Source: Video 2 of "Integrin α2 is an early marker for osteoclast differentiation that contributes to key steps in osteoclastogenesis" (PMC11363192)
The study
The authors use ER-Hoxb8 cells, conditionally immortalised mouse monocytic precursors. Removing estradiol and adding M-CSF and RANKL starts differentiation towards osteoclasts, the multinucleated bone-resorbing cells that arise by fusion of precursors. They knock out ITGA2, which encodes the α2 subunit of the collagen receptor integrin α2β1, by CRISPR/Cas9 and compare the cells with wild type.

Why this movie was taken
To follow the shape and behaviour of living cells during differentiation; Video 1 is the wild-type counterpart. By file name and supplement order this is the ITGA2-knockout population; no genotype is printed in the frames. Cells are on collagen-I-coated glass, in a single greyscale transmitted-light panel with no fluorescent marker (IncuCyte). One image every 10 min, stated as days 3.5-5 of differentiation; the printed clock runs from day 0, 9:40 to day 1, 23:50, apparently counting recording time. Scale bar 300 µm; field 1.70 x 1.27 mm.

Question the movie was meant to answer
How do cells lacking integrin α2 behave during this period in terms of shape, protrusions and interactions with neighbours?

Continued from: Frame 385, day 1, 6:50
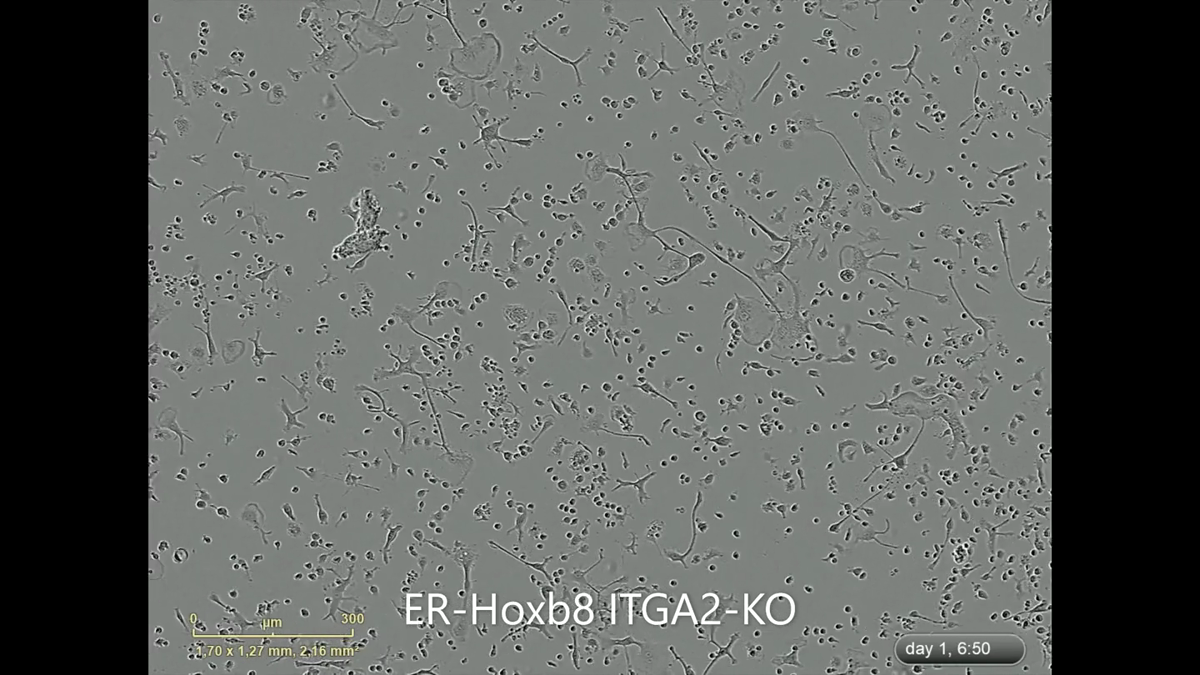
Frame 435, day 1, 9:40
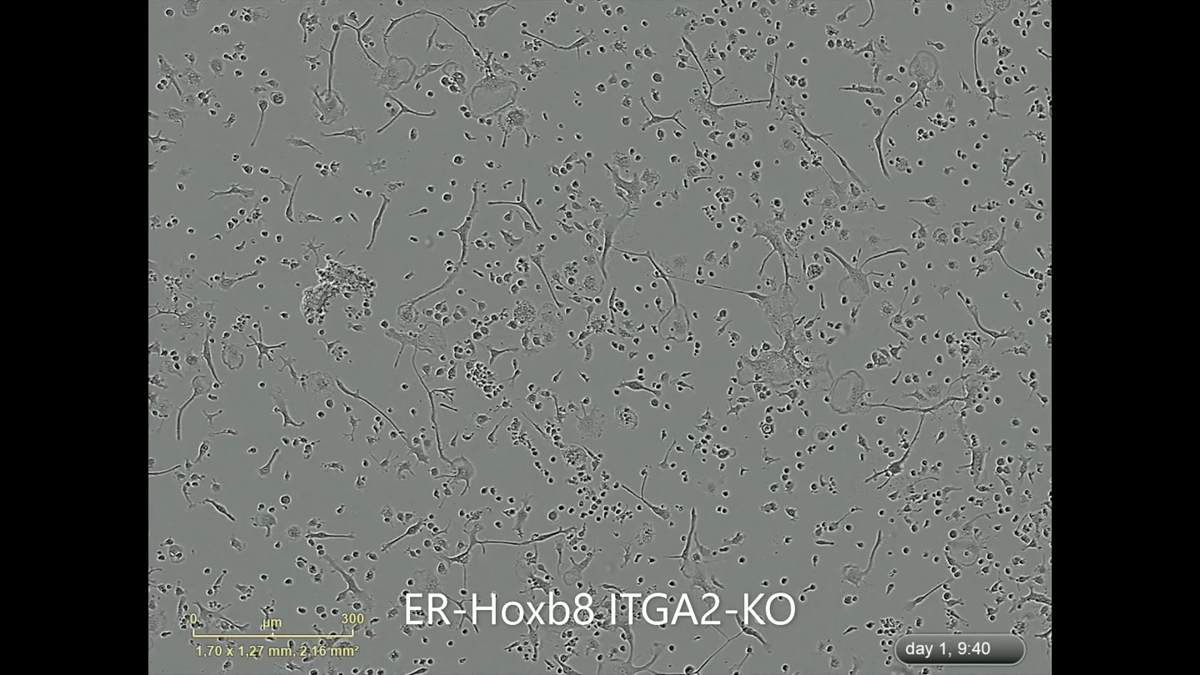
A second apparent merger makes the largest knockout cell so far. At 7:10 a boundary still separates the rounded disc-bearing cell from the body it is pressed against; by 8:10-8:30 it has gone, and both lie inside one rim about 190 µm wide, with the long processes still attached. Fusion is again the likeliest reading. The broad form is brief: by 9:10 the sheet has contracted, and by 9:40 a third cell has brought a rounded sheet to its side on a long arm.

Near the rough mass, a cell spreads a small sheet towards the lower tip of a spindle and meets it by about 7:40. Over the next two hours the sheet shrinks to a narrow node, leaving an apparently continuous chain of about 260 µm with a rounded lower end. Here contact ends in a drawn-out chain, and fusion would look the same as tight end-to-end contact.

Near the top, a many-armed cell opens into a disc around 7:50, 8:30 and 9:10 and shrinks between, a cycle of about 40 minutes, while its long arms shorten. Actin-driven spreading probably alternates with contraction that its edge adhesions cannot resist.

The rough mass turns and shifts by more than 100 µm, supporting a loosely attached aggregate.

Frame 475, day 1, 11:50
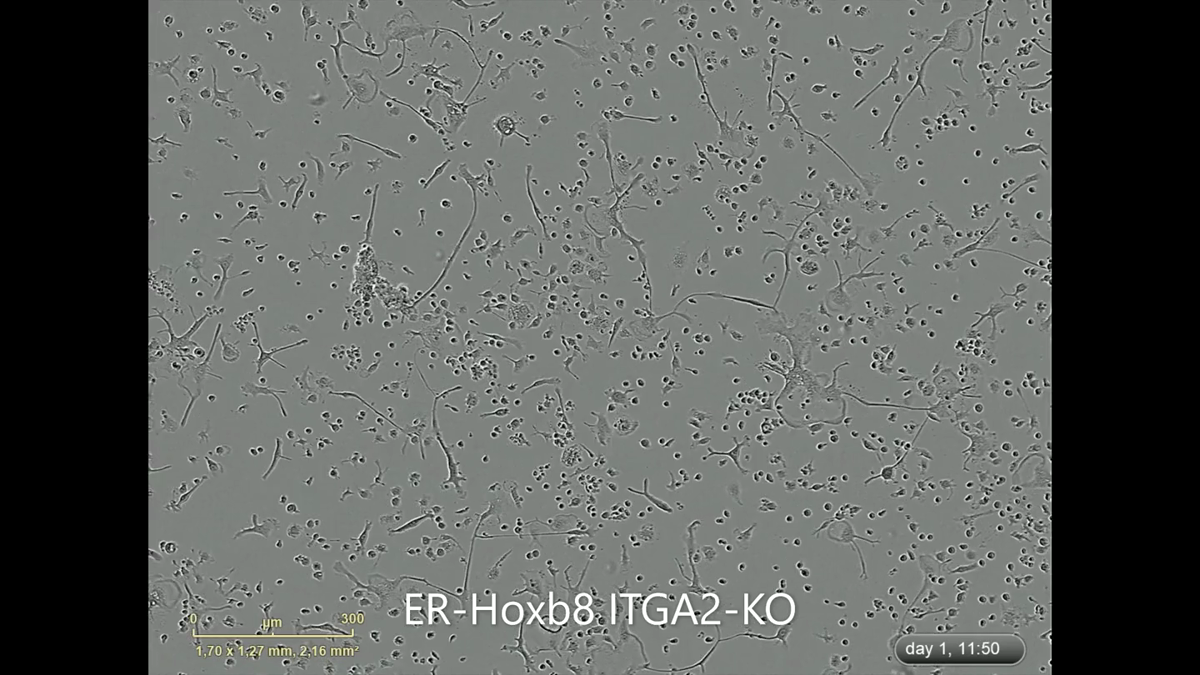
A third knockout cell appears to join the large merged body. Its rounded sheet touches that body by 10:20, and by 11:40-11:50 the two share one smooth rim about 130 µm wide, with the newcomer's long arm still attached. As before, fusion is likely but not marked.

Cells also meet the loose aggregate. Between 11:10 and 11:20 its upper tip reaches a spindle's lower end, and its lower edge reaches the end of the long chain beside it, leaving it bent between the two. Cell traction could contribute, though it was already drifting and elongating beforehand. That chain had lost its central node by 10:20 and become one smooth process with a spread upper end, about 230 µm at first and nearly 280 µm by 11:50. This suggests cytoplasm redistributed along a continuous body, so the earlier end-to-end contact may have fused.

Near the top, the many-armed cell spreads by 10:10-10:20, contracts by 10:50, appears as a broad disc at 11:30 and is small again at 11:50. Left of centre, the link between the paired bodies goes from straight to a thin, slack loop, so its tension has been lost, and the lower body is now a tailed spindle.

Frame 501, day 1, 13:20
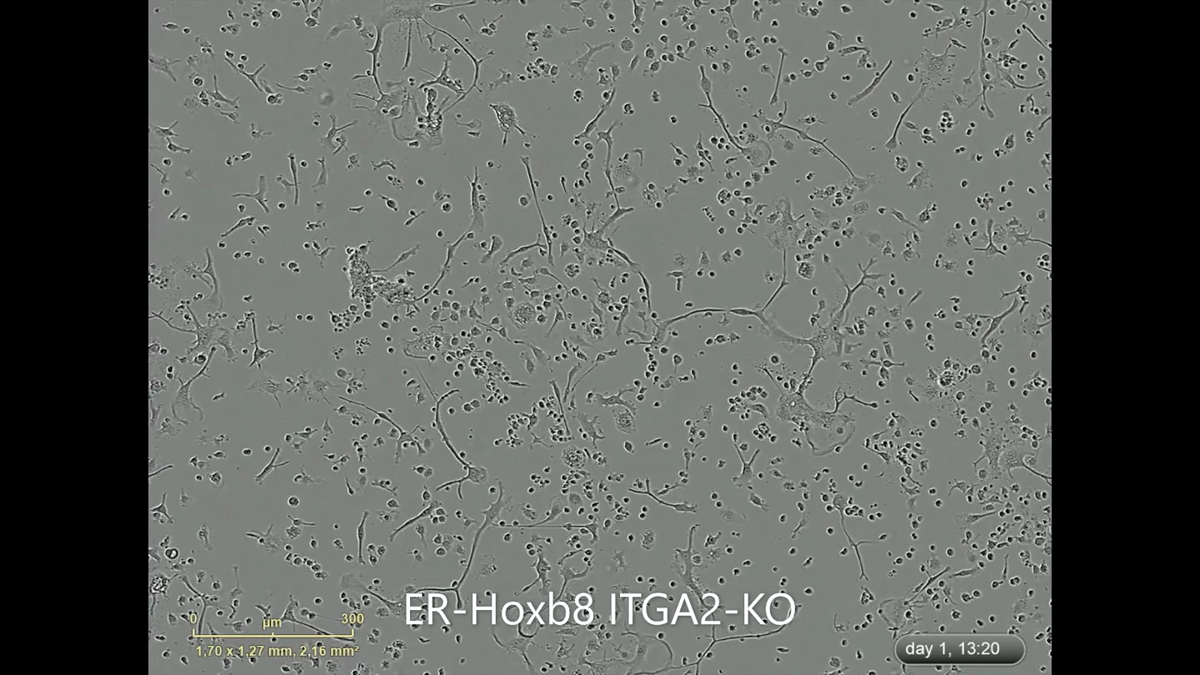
The large merged knockout cell right of centre keeps gaining and losing extensions. It shortens its roughly 175 µm arm towards the lower right, mainly after 12:50. On its opposite side a separate branched cell touches its upper sheet by 12:40-13:00, and by 13:20 the two look continuous, so these branched arms are a joining neighbour's rather than new protrusions. The long process towards the upper-centre hub holds, completing a chain of about 500 µm. Fusion is plausible at the new contact, but overlap would look similar this early.

Near the top, the many-armed cell spreads at 12:10-12:20, contracts by 12:40, becomes a disc at 13:00 and is compact again by 13:20. It can spread without α2, but does not stabilise its edge.

The spindle above the aggregate shortens against its tip, from over 100 to about 60 µm by 13:10, and is no longer distinct at 13:20. It may have contracted onto or under the mass, or been taken up. The aggregate keeps its bent shape and its lower contact, and a thin cell now reaches out from its side, suggesting that it contains or shelters live cells.

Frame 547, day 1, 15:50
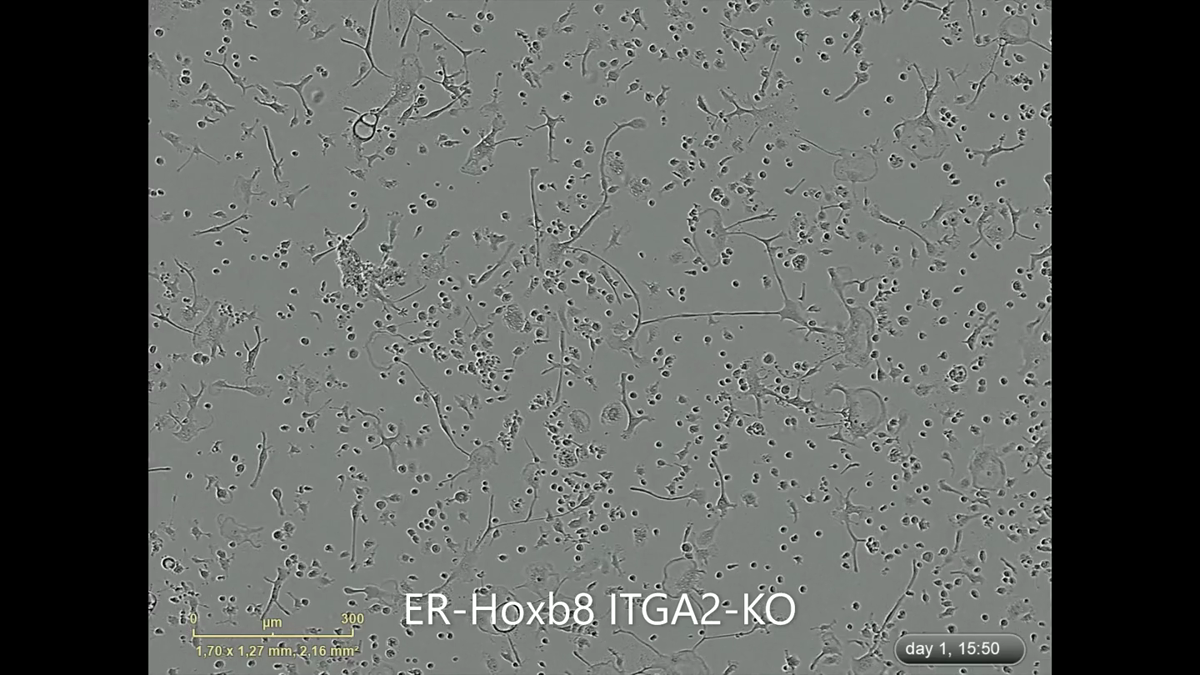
The knockout cells are pulling on their connections: one holds and tightens while another shortens. The bridge between the upper-centre hub and the large cell to its right, gently wavy at 13:20, is a thin, straight strand of about 265 µm by 15:50, meeting the hub's arm at a sharp kink. This suggests tension between anchored ends, and fusion across it remains unproven. Beyond the bridge, the merged mass is itself drawn into two spread bodies joined by a narrowing neck.

The long process beside the aggregate draws in steadily, from roughly 270 to about 150 µm by 15:30, gathering into a small, flat, granular body. This coordinated retraction further favours a single cell over an end-to-end chain.

The many-armed cell near the top spreads at 14:40, contracts by 15:00, then opens one-sided sheets and elongates by 15:50. Nearby, vesicles that crowd the centre of a spread cell swell into two phase-bright vesicles by 13:40-14:00 and stay distinct, about 30 and 40 µm wide by 15:50. They sit at the waist between two thin sheets; giant vacuoles or blebs of a dying cell could explain them. Several rounded sheets now coexist at right, some near 100 µm wide, but most keep arms or tails.

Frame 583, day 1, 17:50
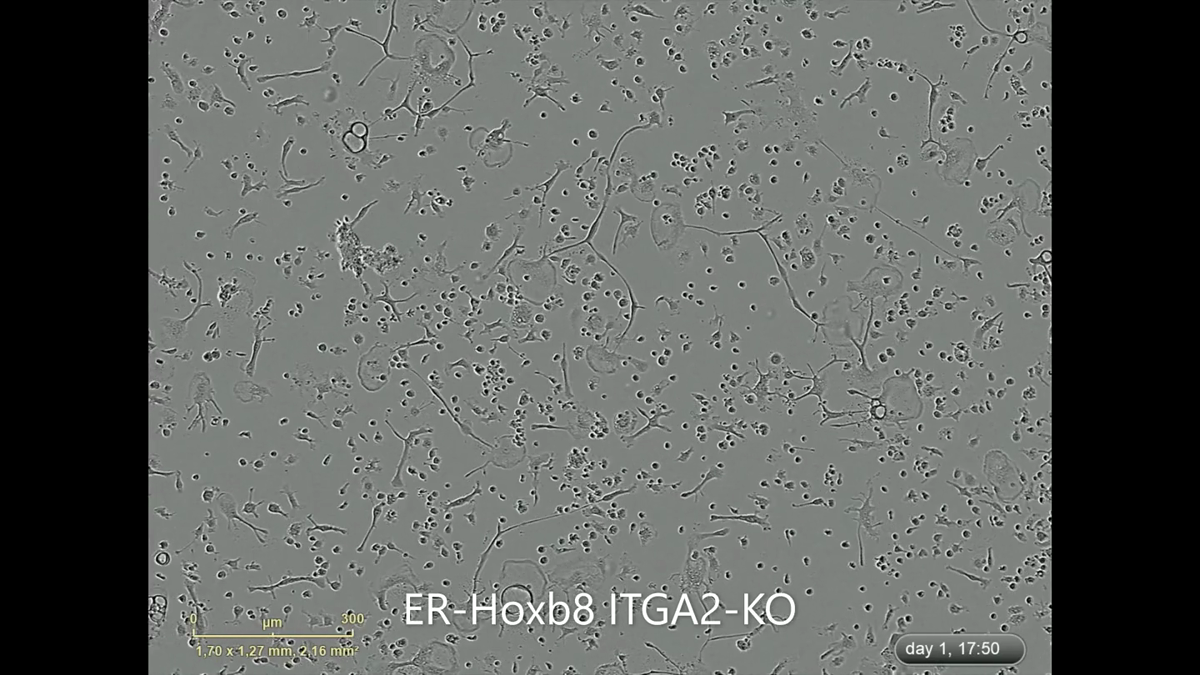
The knockout cells lose a tense link while others merge. The straight bridge from the upper-centre hub thins near its middle at 16:10 and is broken by 16:20; both stubs end in small bulbs and draw back, and the hub's is almost gone by 17:50. Recoil supports tension. The break lies along the strand rather than where it meets either body, so a drawn-out tube may have snapped, though two tips parting would also fit. The hub then spreads a rounded sheet about 90 µm wide while keeping its arms, although spreading had begun by 16:10.

Near the top, a star-shaped cell beside a spread one disappears into it between 16:40 and 16:50, and one sheet now covers both positions; fusion is likely. The many-armed cell goes on pulsing, with discs at 16:10, 17:20 and 17:50 and contraction between.

The two large vesicles remain distinct. The sheets beside them have collapsed and the neighbouring cell has moved away, favouring detached blebs or a ballooned dying cell over vacuoles in that neighbour. Similar vesicles now sit on a spread cell at lower right, so swelling, death or uptake remain possible. Not far below, a smooth-edged rounded cell about 100 µm long has no tail.

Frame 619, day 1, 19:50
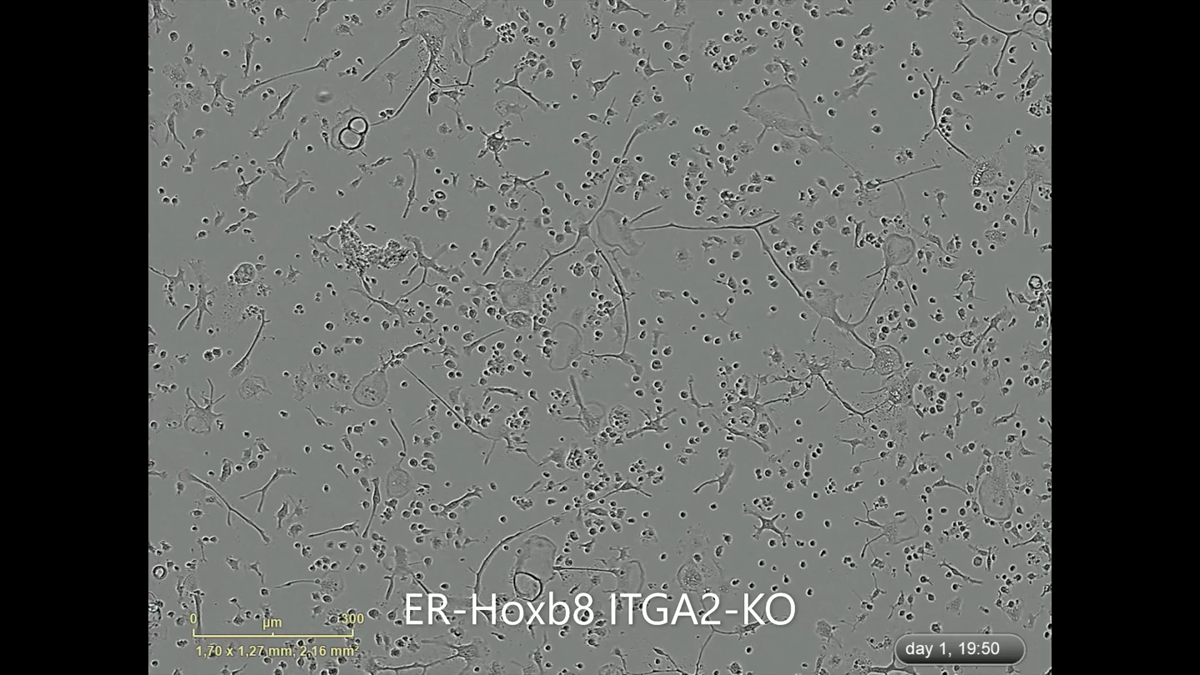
The knockout cells are remaking contact at the upper-centre hub while another junction there weakens. The neighbour's rounded sheet advances about 90 µm towards the hub, reaching or overlapping its margin by 19:30-19:50, while its long arm straightens behind it. Actin-driven protrusion against a rear anchor could explain this; fusion remains unproven. Meanwhile, the hub's lower arm is continuous along its length, but its junction with the hub thins until it can barely be traced at 19:40-19:50, as a rounded sheet spreads at its far end. Opposing traction could thin it without breaking it.

Near the top, the many-armed cell contracts after 18:00 and stays compact and spiky to 19:50, so its pulsing has paused. At upper right, a fan-shaped sheet roughly 130 µm wide keeps a tapering tail. Spreading is not always polarised, however: the smooth-edged cell at lower right, 100 µm or more long, stays tail-free for most of the interval.

Also at lower right, the vesicles disappear between 19:10 and 19:20 as their spread cell shrinks into a granular, armed mass; rupture, emptying or detachment could explain their loss. At upper left, a thin sheet becomes visible around the two large vesicles from about 19:20.

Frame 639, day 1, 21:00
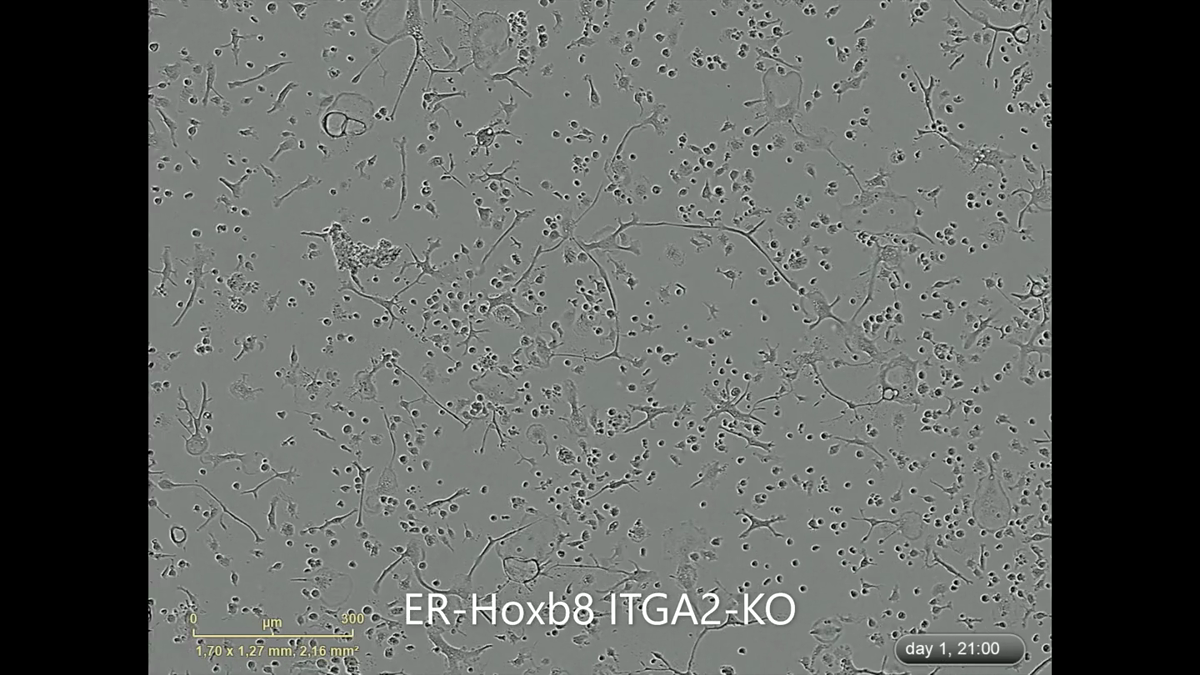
The knockout cells are converting a sheet-to-sheet contact at the upper-centre hub into a narrow link. The neighbour's sheet collapses by 20:00, reopens against the hub by 20:10-20:20, then contracts into branched arms by 20:40. Those arms meet the hub's lower arm by 20:50-21:00, completing an apparent chain of roughly 550 µm. Protrusion probably renews contact and contraction then thins it. At this pair, contact still fails to consolidate into one broad cell, and fusion remains unproven.

The hub's lower arm is clearly joined to it from 20:00 onwards. The rounded sheet at its far end and the hub's lower-left sheet both shrink into small, armed bodies.

At upper left, the thin sheet around the two large vesicles broadens to about 90 µm by 20:20-20:30, and the vesicles turn within it. This weakens my detached-bleb reading: they may be vacuoles in a living cell, or a cell may be spreading around or beneath them. At lower right, where vesicles had vanished, new ones reappear at the same place by 20:20 and enlarge at the base of a re-spread sheet. A cell that empties and refills vesicles points to vacuoles more than to a corpse.

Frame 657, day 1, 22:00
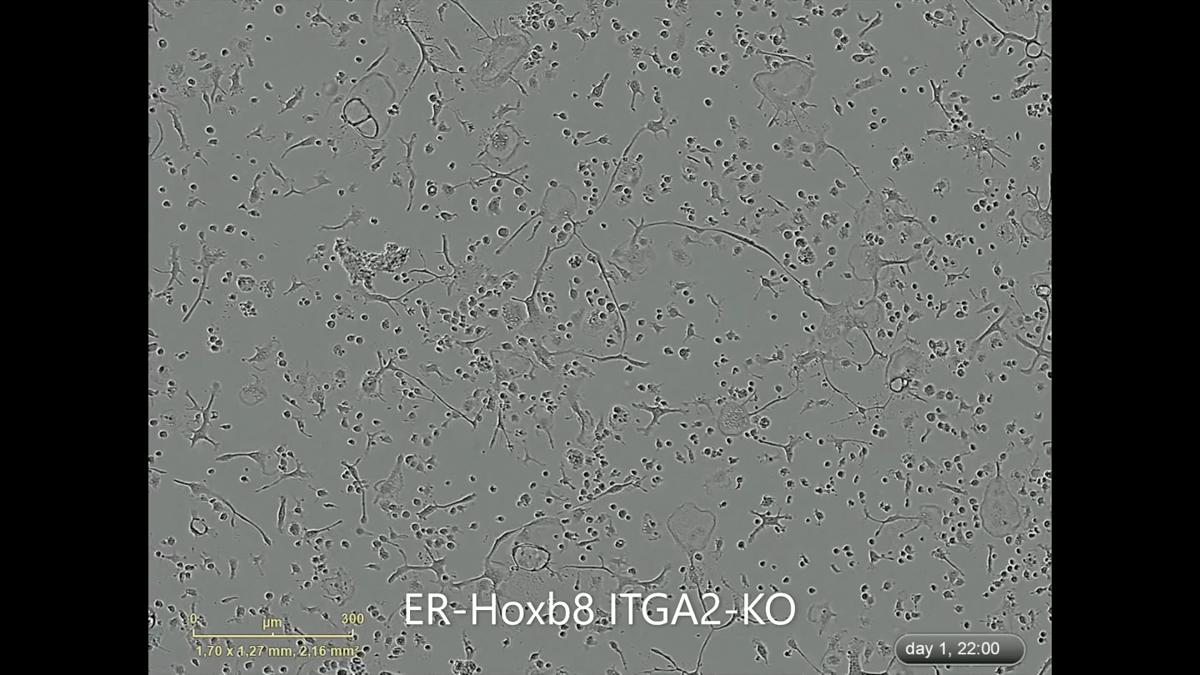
Some contacts between knockout cells now break while others end in merging. At the upper-centre hub the neighbour's arms have pulled away by 21:20, and by 22:00 they sit roughly 100 µm off while the neighbour spreads a new sheet below its long arm, so the chain completed at 21:00 lasted only minutes. That argues against fusion at this contact. Near the top the outcome differs: a branched cell touching a large thin sheet at 21:00-21:10 lies inside the sheet's single rim, about 100 µm across, by 21:20, and one of its arms now trails from that rim. Fusion is the likeliest explanation, with overlap not excluded.

Released from the neighbour's pull, the hub perhaps protrudes more freely: a rounded sheet about 80 µm wide opens by 21:20 and persists to 22:00. The hub's lower-left arm meanwhile appears joined to a granular cell and thickens, which could be cytoplasmic flow or close alignment.

The many-armed cell spreads by 21:20, contracts by 21:40-21:50 and spreads again by 22:00, resuming its pulses at roughly 40-minute intervals. Actomyosin contraction probably keeps overcoming edge adhesion.

The two large vesicles turn and shift while staying with the surrounding sheet, favouring vacuoles in a living cell, though external attachment remains possible.

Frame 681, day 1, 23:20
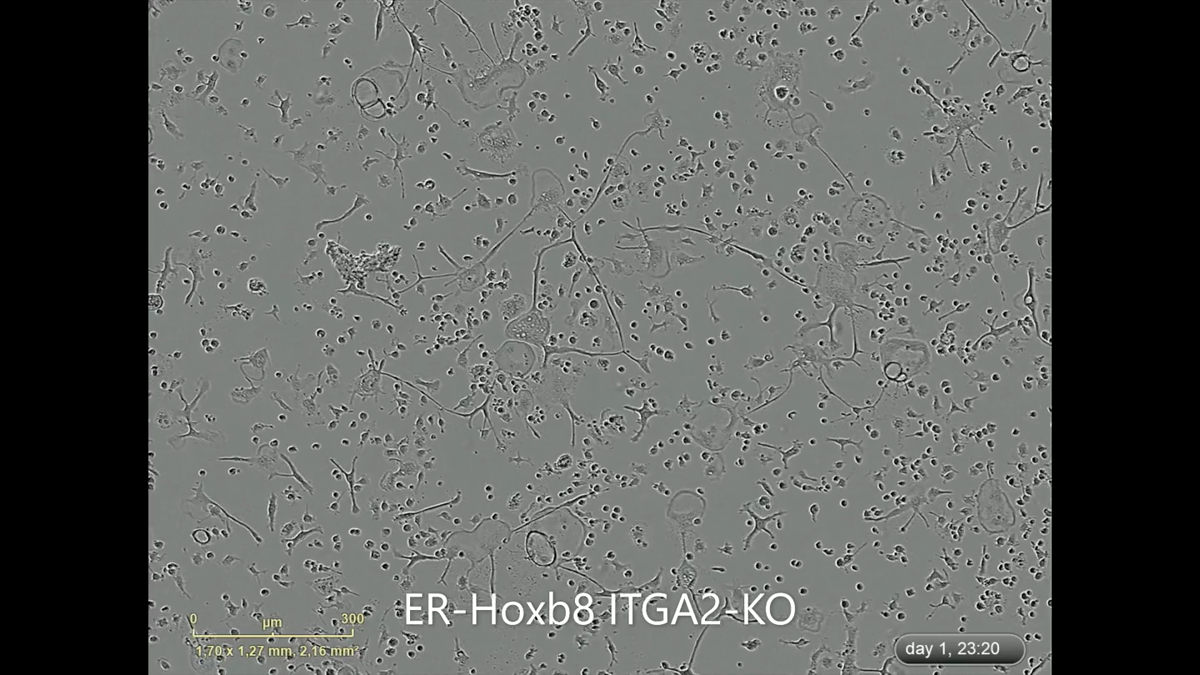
Two arms of the knockout hub now end in one shared body. At 22:10 the granular cell on its lower-left arm and the cell on the far end of its lower arm are still separate; by 22:30 they are continuous, and by 23:10 they have rounded into a triangular body full of small vesicles, with taut arms on both sides. Fusion is likely and would close the network into a loop; the vesicles could be vacuoles that form as the body contracts. The rounded disc beside it, about 100 µm wide at 22:20 and 75 µm at 23:20, is a separate neighbour with its own rim and, at first, its own tail. It presses against the body without merging.

The hub also gains an apparent link towards the aggregate, through the spindle beside it and a small rounded cell. The former neighbour, still detached, spreads an irregular sheet at its arm's end, so spreading continues without hub contact.

Near the lower edge, two adjacent spreading lobes become one bilobed sheet by 23:20, trailing arms behind it, another probable merger. The large vesicle beside them persists but changes orientation and outline. It could be a vacuole or a trapped dying cell; persistence alone does not separate these.

